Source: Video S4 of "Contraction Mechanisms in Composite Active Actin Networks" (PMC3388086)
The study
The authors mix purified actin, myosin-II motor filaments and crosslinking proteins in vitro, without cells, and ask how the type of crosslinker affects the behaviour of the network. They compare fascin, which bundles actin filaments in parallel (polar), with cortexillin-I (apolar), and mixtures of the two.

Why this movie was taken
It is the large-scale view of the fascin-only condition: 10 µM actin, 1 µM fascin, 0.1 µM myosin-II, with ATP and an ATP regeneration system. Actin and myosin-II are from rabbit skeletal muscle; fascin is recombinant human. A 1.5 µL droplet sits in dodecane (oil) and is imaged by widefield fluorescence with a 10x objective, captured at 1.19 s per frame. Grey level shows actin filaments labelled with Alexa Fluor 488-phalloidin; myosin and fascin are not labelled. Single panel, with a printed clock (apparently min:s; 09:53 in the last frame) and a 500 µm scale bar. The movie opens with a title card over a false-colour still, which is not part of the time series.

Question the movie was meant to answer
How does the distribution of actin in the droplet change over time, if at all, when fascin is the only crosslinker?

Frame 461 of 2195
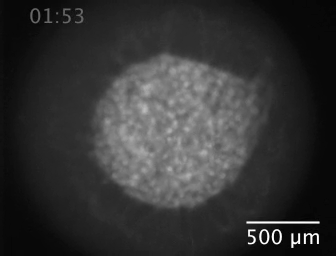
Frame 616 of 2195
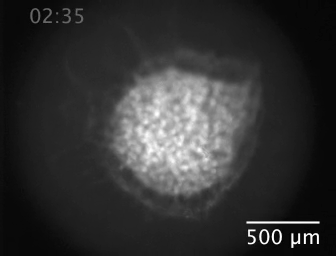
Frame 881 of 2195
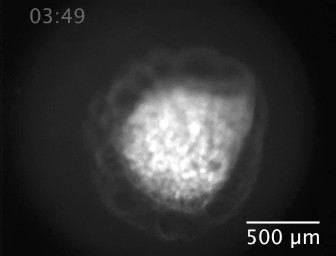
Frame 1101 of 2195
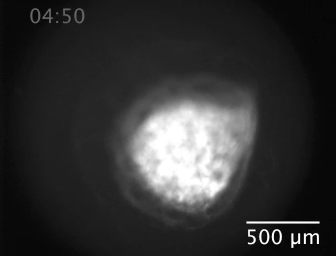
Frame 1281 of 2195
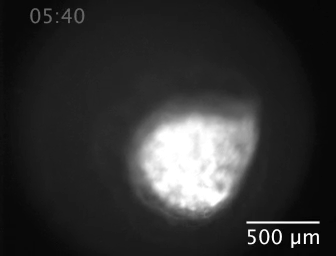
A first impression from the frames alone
The third network closes as a ring of rounded, bleb-like lobes rather than a smooth front. Thin actin arcs outline rounded dark compartments. One almost closed circle is visible by 02:56 and a row of several by 03:13. Their size falls from very roughly 300-400 µm to about 200 µm by 03:48, and they flatten away by about 04:40. The first collapse had no such foam-like outline. Inference: fluid squeezed from the main gel may inflate a weak actin sheet between attachment points, much as pressure inflates a bleb. Alternatives are holes torn in a thin sheet under tension, or regularly spaced strands pulling cusps inward. Each implies different mechanics, and neither expelled flow nor sheet rupture is addressed by the background.

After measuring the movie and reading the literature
Later actin waves collapse as rounded lobes
In the one droplet of actin, myosin and fascin filmed under this condition, the third network to contract closes around the first as a row of rounded, dark-centred lobes with strands between them; what makes the lobes was not tested.

What makes the lobes is untested: no tracer beads, 3D imaging or replicate droplet exist here, and several measurements went against my favoured reading.

What is seen. In this droplet a dense actin gel collapses first, then fainter networks re-form outside it and are drawn in. The source paper reports these waves and marks three on a kymograph, but a single-line kymograph cannot show their shape. From about 02:28 to 04:22 the third network is a ring of rounded arcs enclosing dark compartments along the top, left and bottom of the gel. They persist, move coherently and share walls, so they are real. The second wave is already scalloped, with spokes crossing to the gel, which corrects the first reader; the fourth is diffuse. Only three of roughly ten lobes could be measured. One adjoining pair narrows from about 535 to 347 um between frames 573 and 861 and shows a clear dividing wall from about 653; the top lobe stays near 400 um from 701 to 765, flat or slightly wider.

What might cause it. Inflation by expelled fluid predicts early growth. The pair does not grow, and the core changes little while the third-wave lobes appear, but the threshold used is biased by brightening, and the core was still shrinking fast during the second wave. Outward solvent flow is real in related fascin gels (PMC6018151). Inflation is thus less likely, not excluded.

Strands holding back a weak network fit somewhat better. In two cases followed by eye a strand precedes a lobe wall. Outer walls at frame 701 match gel-near strands (r = 0.40 against a shifted 95% limit of 0.29), but only 3 of 11 comparisons passed, all sharing that one outer profile; the match is lost by 765 and wave-two strands do not predict wave-three walls. Two automatic front trackers failed, so inward motion rests on kymographs read by eye. I put tethers at about 45%.

Scope. Four other movies show no lobed ring, but none repeats the condition, so this is one droplet. Source figures 3, 4, 6 and S1 were opened; Fig. 1 and S5, which include fascin data by caption, were not. The passages examined do not mention lobes, nor do those read in PMC7295813 or PMC5067607. What is left as new is the shape of the later waves, a modest structural detail.

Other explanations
1. Pressure-inflated, bleb-like lobes (about 20%). FOR: convex outer arcs; top-lobe width 392 -> 413 um over 701-765, within error; bead-tracked outward flow in fascin-actomyosin gels (PMC6018151); while wave-2 lobes formed the core was still shrinking fast (17,974 px at 485 to 14,841 at 565), so fluid was then being expelled. AGAINST: the pair narrows 535 to 347 um without growth; core area changes little while wave-3 lobes form (14,841 at 565 to 13,659 at 805), although a fixed brightness threshold on a brightening core biases this towards constancy; no sealed sheet shown.
2. Holes formed in a contracting network without tethers (about 25%). FOR: rounded voids. AGAINST: none was seen opening. Hard to separate from the tether model.
3. Projection of overlapping strands or of the curved droplet (about 10%). FOR: widefield, NA 0.2. AGAINST: coherent motion and shared walls.
4. Display or compression artefact (<1%): persistence and coherent motion exclude it.

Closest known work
NEAREST: PMC3388086 (opened, keyword passages): the same droplet; reports the waves. Left as new: their lobed, spoked shape.
PMC6018151 (opened, keyword passages): fascin-myosin sheets, bead-tracked outward flow, rare rupture; a single contraction of a thin sheet, no lobed ring in the passages read.
PMC7295813 (opened, keyword passages): extract droplets with periodic centripetal waves and actomyosin bridges between cluster and boundary; no lobed front in the passages read.
PMC5067607 (opened, keyword passages): boundary force balance sets concave and rounded edges in light-activated gels; no repeated waves.
PMC7173961 and PMC3162599: search openings only, not opened.

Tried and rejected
Against the reading: top-lobe width did not fall over frames 701-765; 8 of 11 angular comparisons were not significant, including all wave-2 to wave-3 ones; wave-2 lobes coincide with rapid core shrinkage. Failed measurements: watershed areas leaked or collapsed; ray-cast outlines were wrong except the upper-left pair at 701-845, and two wrong ones rose slightly at 701-733; the first front tracker locked mostly on the droplet edge (5.8% outward steps, 16.5% inward) and the second on the image border (no motion), so there is no measured front speed. Interior-versus-outside intensity is confounded by the dim rim. First views of the other movies were overexposed; three were repeated at lower gain, the no-crosslinker movie was not.

